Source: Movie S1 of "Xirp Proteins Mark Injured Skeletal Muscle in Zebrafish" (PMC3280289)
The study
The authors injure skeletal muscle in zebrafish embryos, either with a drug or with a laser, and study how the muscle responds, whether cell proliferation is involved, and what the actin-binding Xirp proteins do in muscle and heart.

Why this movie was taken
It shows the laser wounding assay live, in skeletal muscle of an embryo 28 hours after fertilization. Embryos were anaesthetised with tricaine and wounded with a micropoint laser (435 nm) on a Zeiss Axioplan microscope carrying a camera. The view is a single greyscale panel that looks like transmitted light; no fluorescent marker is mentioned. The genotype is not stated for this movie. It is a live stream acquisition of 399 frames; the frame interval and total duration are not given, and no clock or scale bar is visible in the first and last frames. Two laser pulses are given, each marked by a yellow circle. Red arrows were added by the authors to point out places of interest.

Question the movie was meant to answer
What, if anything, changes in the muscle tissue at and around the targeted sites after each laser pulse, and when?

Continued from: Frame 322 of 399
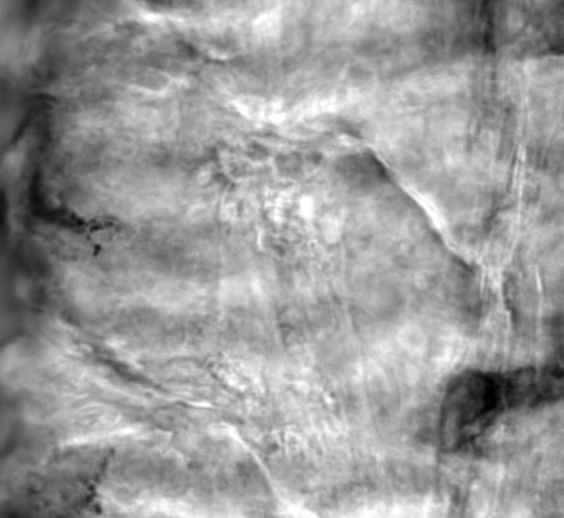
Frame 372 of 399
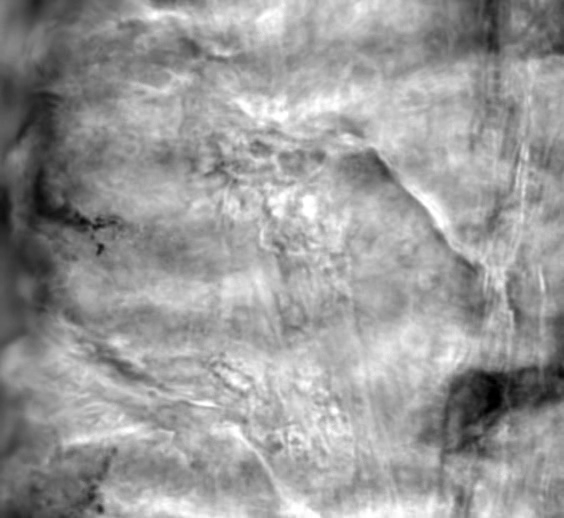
The injured muscle has probably reached a slower stage of breakdown beside the near septum, while debris beside the far septum still accumulates. By the near septum, the compact bright body stays with the drifting tissue, and the material next to it condenses into a second bright clump. Persistence in place still favours swollen or fused membrane compartments over a migrating phagocyte. The patch's target-facing edge becomes more sharply scalloped, with a few granules beyond it on the midline side: local fragmentation may continue, but any advance is small.

The dark, bright-rimmed compartments near the septum's curved end persist in the same place, having been present since they were small. That favours vacuoles in the injured tissue over skin cells merely coming into focus. Streaks between the patch and target sharpen; they could border an emptied fibre or be intact neighbours.

Beside the far septum, granules grow coarser and more numerous, especially toward the midline, so the two ends of the injured fibres are not in step. Both septa drift slightly toward the midline at constant spacing, so the earlier shortening is held rather than reversed. I see no clearance or repair.

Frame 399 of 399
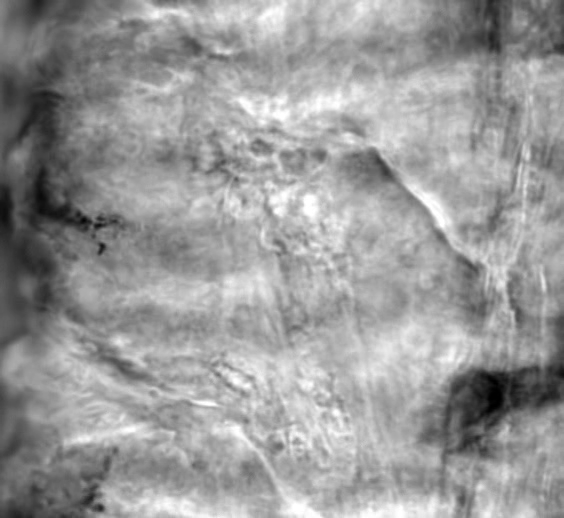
The injured muscle changes little beside the near septum now, so the movie ends with unresolved wreckage rather than repair. There, the two bright bodies and the dark, bright-rimmed compartments keep their places and most of their form. Granules on the patch's target-facing, midline side stand out a little more. Slow swelling and fragmentation of membrane and myofibril remnants could explain this, though slight refocusing could too. A phagocyte would probably have crawled or changed shape more, but I cannot exclude a stationary one.

Beside the far septum, the granular debris is still becoming slightly more distinct, mostly on its midline side, so breakdown at that end may not be finished. Septal spacing is constant over these last frames, but the wounded side has kept its shortened length.

Overall, the pulses brought quick trunk movement, then retraction or breakdown toward both attachments, then slow local shortening with granulation at both ends. That favours damage limited to a few fibres. In other laser-injured zebrafish muscle, fibres survived lesions below about four micrometres and died from larger ones [PMC5031802], so these fibres may be dying; without a membrane or calcium marker, neither rupture nor death was directly resolved.

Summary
Zebrafish myotome fibres span from one myoseptum to the next, passing force through attachments at both ends. Tricaine silences nerves, but at usual doses it spared directly stimulated muscle in older larvae [PMC4121177], so a laser hit can still make muscle contract, directly or through calcium entering torn membrane. The muscle starts intact (frame 1). One frame after the first pulse (frame 30), the septa draw together by a little over a fifth. The trunk then swings, reverses and creeps back through frame 63, but the segment stays about a sixth short in line with the wound, through bending or partial contracture. The second pulse, very probably at frame 64, moves the trunk but barely changes septal spacing. From frame 72 to about 112, dark-edged boundaries in the muscle, marked by the authors' arrows, travel toward both septa, probably as injured fibres retract or break down. From about frame 140 to 272, the septa converge by some 15 per cent in line with the wound but hardly at all near the midline, bending the near septum. Debris appears beside the far septum by about frame 165 and beside the near septum from about frame 180. By frame 399 the near side has nearly levelled off, while the far side still changes slightly.

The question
The movie answers most of it. After the first pulse, it clearly shows abrupt shortening and trunk movement (frames 30 to 31), but no lasting lesion can be identified by frame 56. After the second pulse, movement is immediate (frame 64), and lasting change follows: retraction or breakdown toward both septa (frames 72 to 112), then local shortening with coarse debris beside both attachments (frames 140 to 399). Comparing frames 56, 112, 222 and 399 shows this best. Cut ends and membrane rupture are not resolved, and focus shifts weaken the early evidence. The two pulses' contributions cannot be separated, since the first could have caused delayed damage. Real times are unknown, and no repair is seen.

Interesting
First, the two pulses evoke different movements. The segment was already short at the second pulse, which also probably hit about a seventh of a segment away; altered excitability or pulse energy could matter too. The difference is fairly certain, its cause is not. Calcium imaging with matched pulses, varied tricaine doses and off-muscle control shots would test it.

Second, boundaries retreat quickly and then slow, and debris later collects near both attachments while the stretch between stays smoother. Fibre contents may hypercontract and leave an emptied sleeve of membrane and matrix. I am fairly sure of the pattern but unsure of the sleeve, since the lines there may be intact neighbours. Confocal imaging of labelled actin, membrane and laminin would show it.

Third, the near septum is dragged toward the wound only in line with it, long after the pulses, as debris appears. Slow contracture or collapse of injured fibres could pull on attachments that still hold. The convergence is well supported; its cause is not, and tilt could add to the curve. Calcium and septal-matrix labels, myosin or calpain inhibition and a macrophage reporter would separate active pull, proteolysis and phagocytes.

